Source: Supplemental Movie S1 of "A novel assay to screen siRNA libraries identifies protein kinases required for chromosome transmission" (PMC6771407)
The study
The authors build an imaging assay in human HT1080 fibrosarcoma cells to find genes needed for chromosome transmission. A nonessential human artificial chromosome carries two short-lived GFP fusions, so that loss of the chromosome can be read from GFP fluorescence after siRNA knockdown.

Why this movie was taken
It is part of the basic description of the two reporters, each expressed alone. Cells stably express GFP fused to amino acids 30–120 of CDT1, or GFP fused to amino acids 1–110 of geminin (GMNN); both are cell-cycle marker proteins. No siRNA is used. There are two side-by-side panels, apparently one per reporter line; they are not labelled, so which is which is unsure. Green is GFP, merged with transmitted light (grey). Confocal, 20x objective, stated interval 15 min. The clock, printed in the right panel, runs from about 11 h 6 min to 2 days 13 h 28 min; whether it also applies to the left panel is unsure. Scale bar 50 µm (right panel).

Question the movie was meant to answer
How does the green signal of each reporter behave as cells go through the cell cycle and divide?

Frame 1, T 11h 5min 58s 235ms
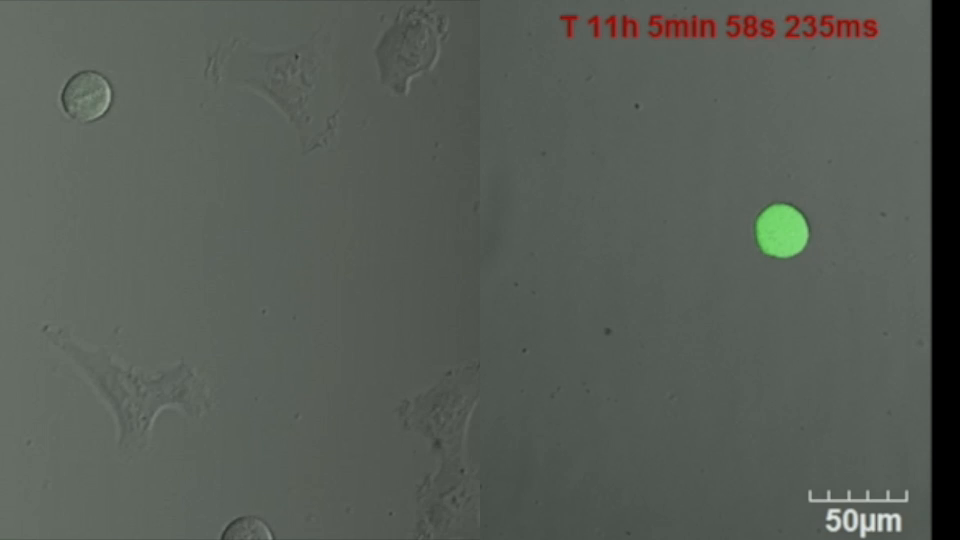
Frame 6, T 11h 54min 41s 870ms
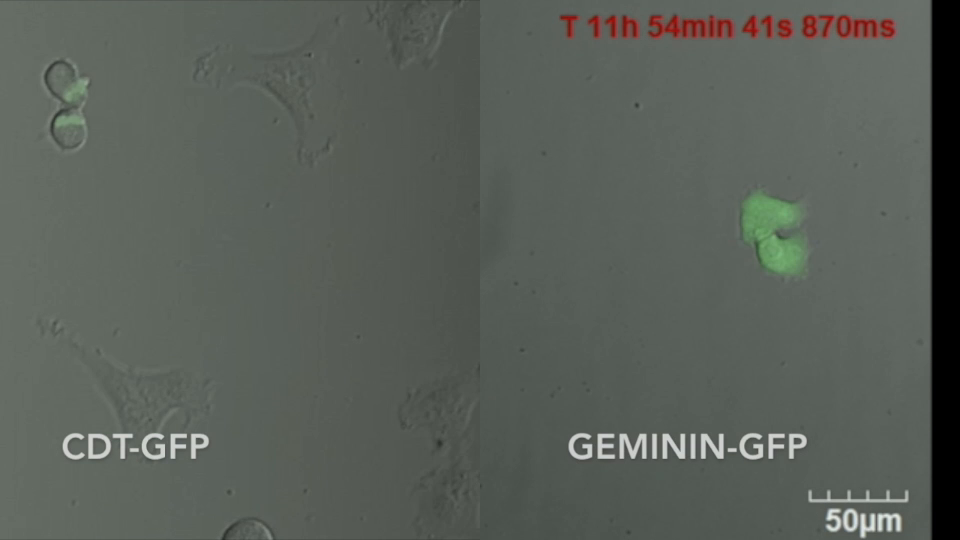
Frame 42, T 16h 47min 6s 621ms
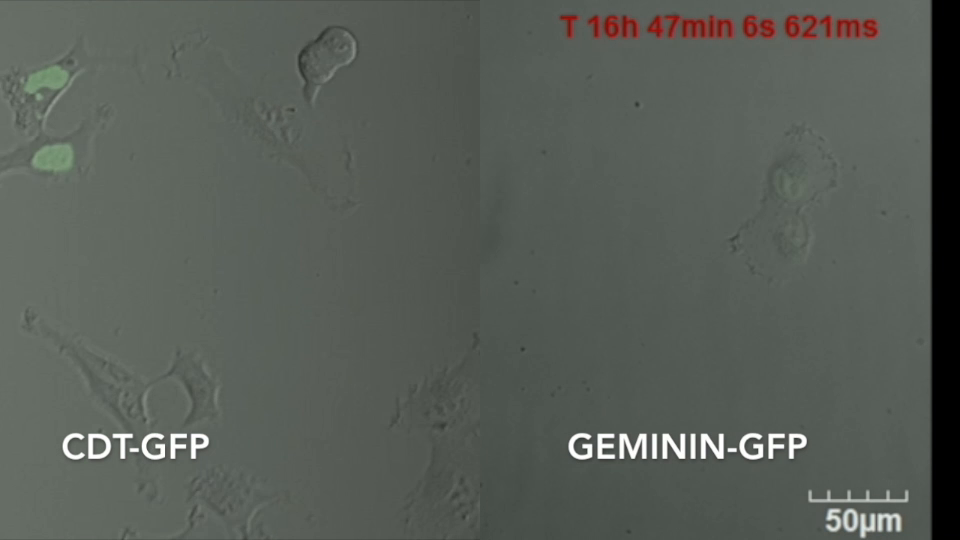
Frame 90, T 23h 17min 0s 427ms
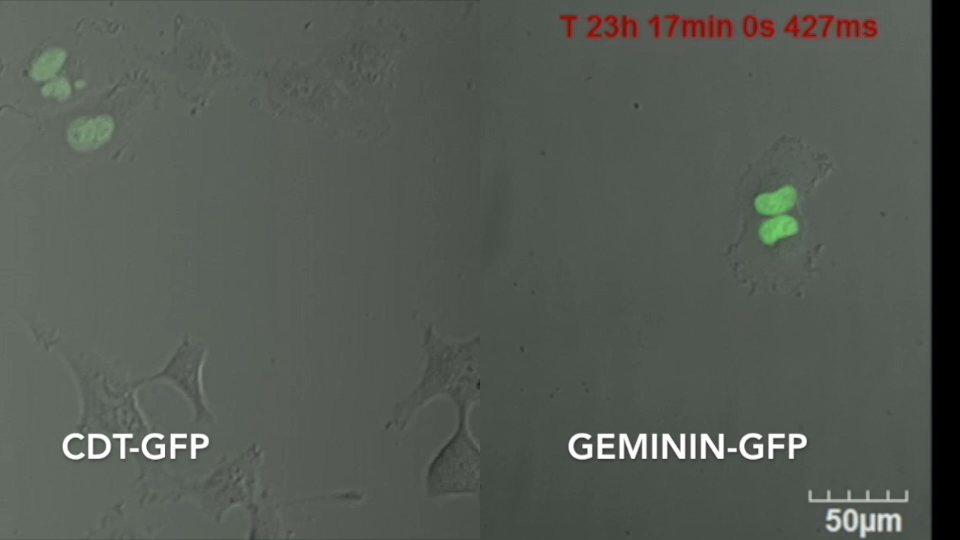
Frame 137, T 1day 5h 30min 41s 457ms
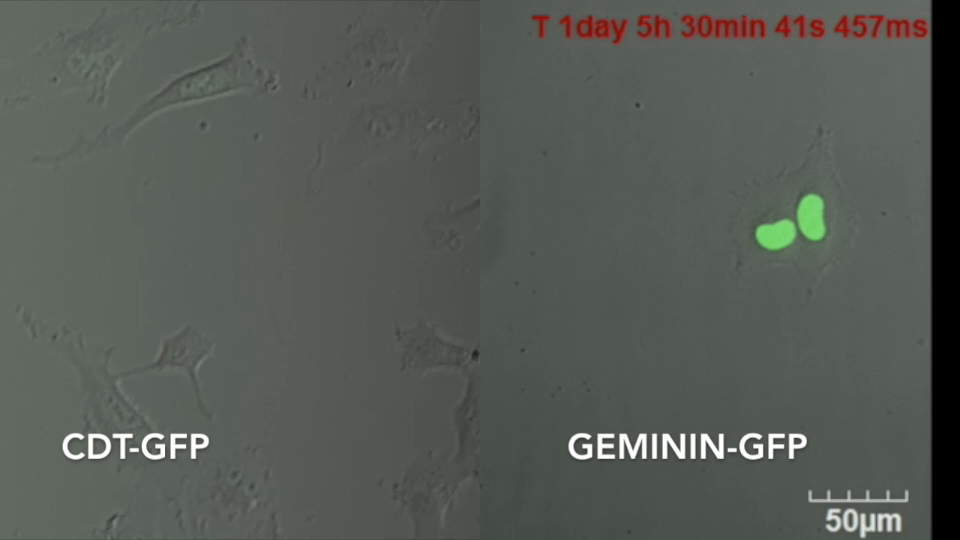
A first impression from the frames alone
The two reporters place G1 exit hours apart within cycles of similar length. Both families divide again after about 19-20 h. The geminin daughters show nuclear GFP about 4-5 h after division (faint near frame 37, clear by frame 54). The CDT1 daughters keep full GFP until about 11 and 13 h. Read simply, G1 lasts about 4 h in one line and more than 11 h in the other, leaving about 14 h or about 7 h for S/G2. CDT1(30-120) loss normally marks S-phase onset and geminin rises near it. My inference is one of three things: the lines have very different G1 lengths, CDT1 fragment loss lags replication, or APC/C-Cdh1 switches off well before S. A long window in which both reporters are stable would affect how a GFP-loss assay is read. The left panel's clock is uncertain, but an error of about 8% cannot explain the gap.

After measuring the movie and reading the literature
Two cell-cycle reporters switch hours apart
In two sister cells per line the geminin marker came on 4-5 hours after division while the CDT1 marker was half lost at 12-14 hours, but later cells in the same movie vary as much within each line, and although cells carrying both markers fit some overlap (as already known for this pair), its length could not be measured.

The first reader saw that geminin-GFP appears early and CDT1-GFP disappears late in two HT1080 lines with cycles of about 20 h. The pixels agree. Both first-generation geminin daughters are dark until 4-5 h after division. Both CDT1 daughters reach half-loss at 12.3 and 14.3 h and divide 6-8 h later. The two panels appear to share a clock: 202 and 187 distinct images cover the same 50 h.

No S-phase marker and no two-colour recording is available, so whether this is G1 length, reporter lag or early APC/C-Cdh1 shut-off cannot be settled here.

Each panel starts from one cell. In the next generation geminin onset moves to 11-13 h in three of four cells and 17-18 h in one, and CDT1 loss to about 15, 15, 24 and about 28 h. Variation within a line is as large as the gap between lines, so much of the gap need not belong to the reporters. Still, CDT1 is later in both generations.

Movie S2 carries both reporters in one cell, in one colour. Four of six cycles show GFP falling to 0.61-0.72 of its first peak and then climbing. I first matched these ratios to a 2-4 h lag. A full fit went against that precision: zero lag fits worse in six of six cycles, but lags from 2 to 8 h fit almost equally, and the minimum is at 5-8 h in five of six. S2 thus fits some overlap and leaves its length open; clipped display values and a possible small focus change in the first two sisters add doubt.

Overlap itself is in print. With the same domains in HeLa, double-positive cells hold 2-4C DNA (PMC10958192), and early-S cells show both colours (PMC7705701). CDT1(30-120) lacks the PIP degron that marks S onset. One of six CDT1 cells began fading only about 4 h before mitosis, which fits loss after S entry but does not show it.

The source paper draws an 18-mark clock with both switches near 8 and reports no overlap or variation. For the HAC assay, overlap should do no harm (inference); GFP is undetectable for about 1-2 h after division in the S2 cells examined.

Verdict: the times are real; the cause is untested; variable G1 plus a known overlap suffices, while a long overlap remains allowed. PCNA foci with two-colour reporters in one clone would decide.

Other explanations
A. A long overlap (about 5-8 h) typical of these HT1080 lines (about 20%). For: first-generation times; best-fit lag 5-8 h in 5 of 6 S2 cycles. Against: dip ratios alone favour 2-4 h; 1 of 6 cycles prefers 3 h; fits are flat, so this is allowed rather than shown.
B. Only G1 length differs, both reporters switching together at S onset (about 9%). For: wide within-line variation. Against: zero-lag sums fit S2 worse in 6 of 6 and predict dips to 0.04-0.20 of the first peak; loss-to-mitosis of about 3-8 h against about 14 h after geminin onset.
C. APC/C-Cdh1 off many hours before S (about 4%). Not separable here. PMC11564245 reports geminin with a slight lag after S onset instead.
D. Clock, gain, bleaching or focus artefact (about 2%). Panels in register; neighbouring nuclei change independently; gain could move geminin onset somewhat, not by seven hours (inference). In S2 the first two sisters dip together; background was steady, but fine-detail variance of the transmitted image was lower in the dips (0.21-0.24 against 0.26-0.32), so a small focus contribution is not excluded for those two. The later dips are not simultaneous.

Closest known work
Nearest: PMC10958192 (opened): same domains, Fucci(SA), in HeLa, two colours; double-positive cells have 2-4C DNA, i.e. both reporters coexist during replication. It also made HT1080 Fucci(SA) cells, but the passage read gives only bright labelling, no timings. New here: hour-scale traces in HT1080, single-colour and from few cells.
PMC7705701 (opened): HeLa-Fucci(SA) early-S cells emit both colours; cells aligned at mitosis spread widely in time at G1/S. Same overlap and variability, other cell line.
PMC13705591 (opened): delayed hCDT1(30/120) degradation in chicken DF1 cells, attributed to avian Cy-motif differences; similar delay, other species and cause.
PMC11564245 (opened): PIP-degron CDT1 marks S onset exactly; geminin slightly later. Differs in reporter.
PMC9806258 (opened): reuses this HAC/dGFP; G1 versus S-G2-M description only.

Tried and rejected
Clock mismatch: rejected by counting distinct images. Bleaching or lamp change: neighbouring nuclei change independently. My own 2-4 h lag from dip ratios: withdrawn as an estimate after the full fit. My earlier statement that S2 excludes 7-8 h: withdrawn. Focus: not fully excluded for the first two S2 sisters. S2 cell A2 (abrupt fall while the nucleus lobulates) and B2 (noisy) show no clean dip; they are counted in the 6 fits but not in the 4 dips. Late tracks that jump to neighbours after GFP loss were not used for timing. S9 was uninformative.

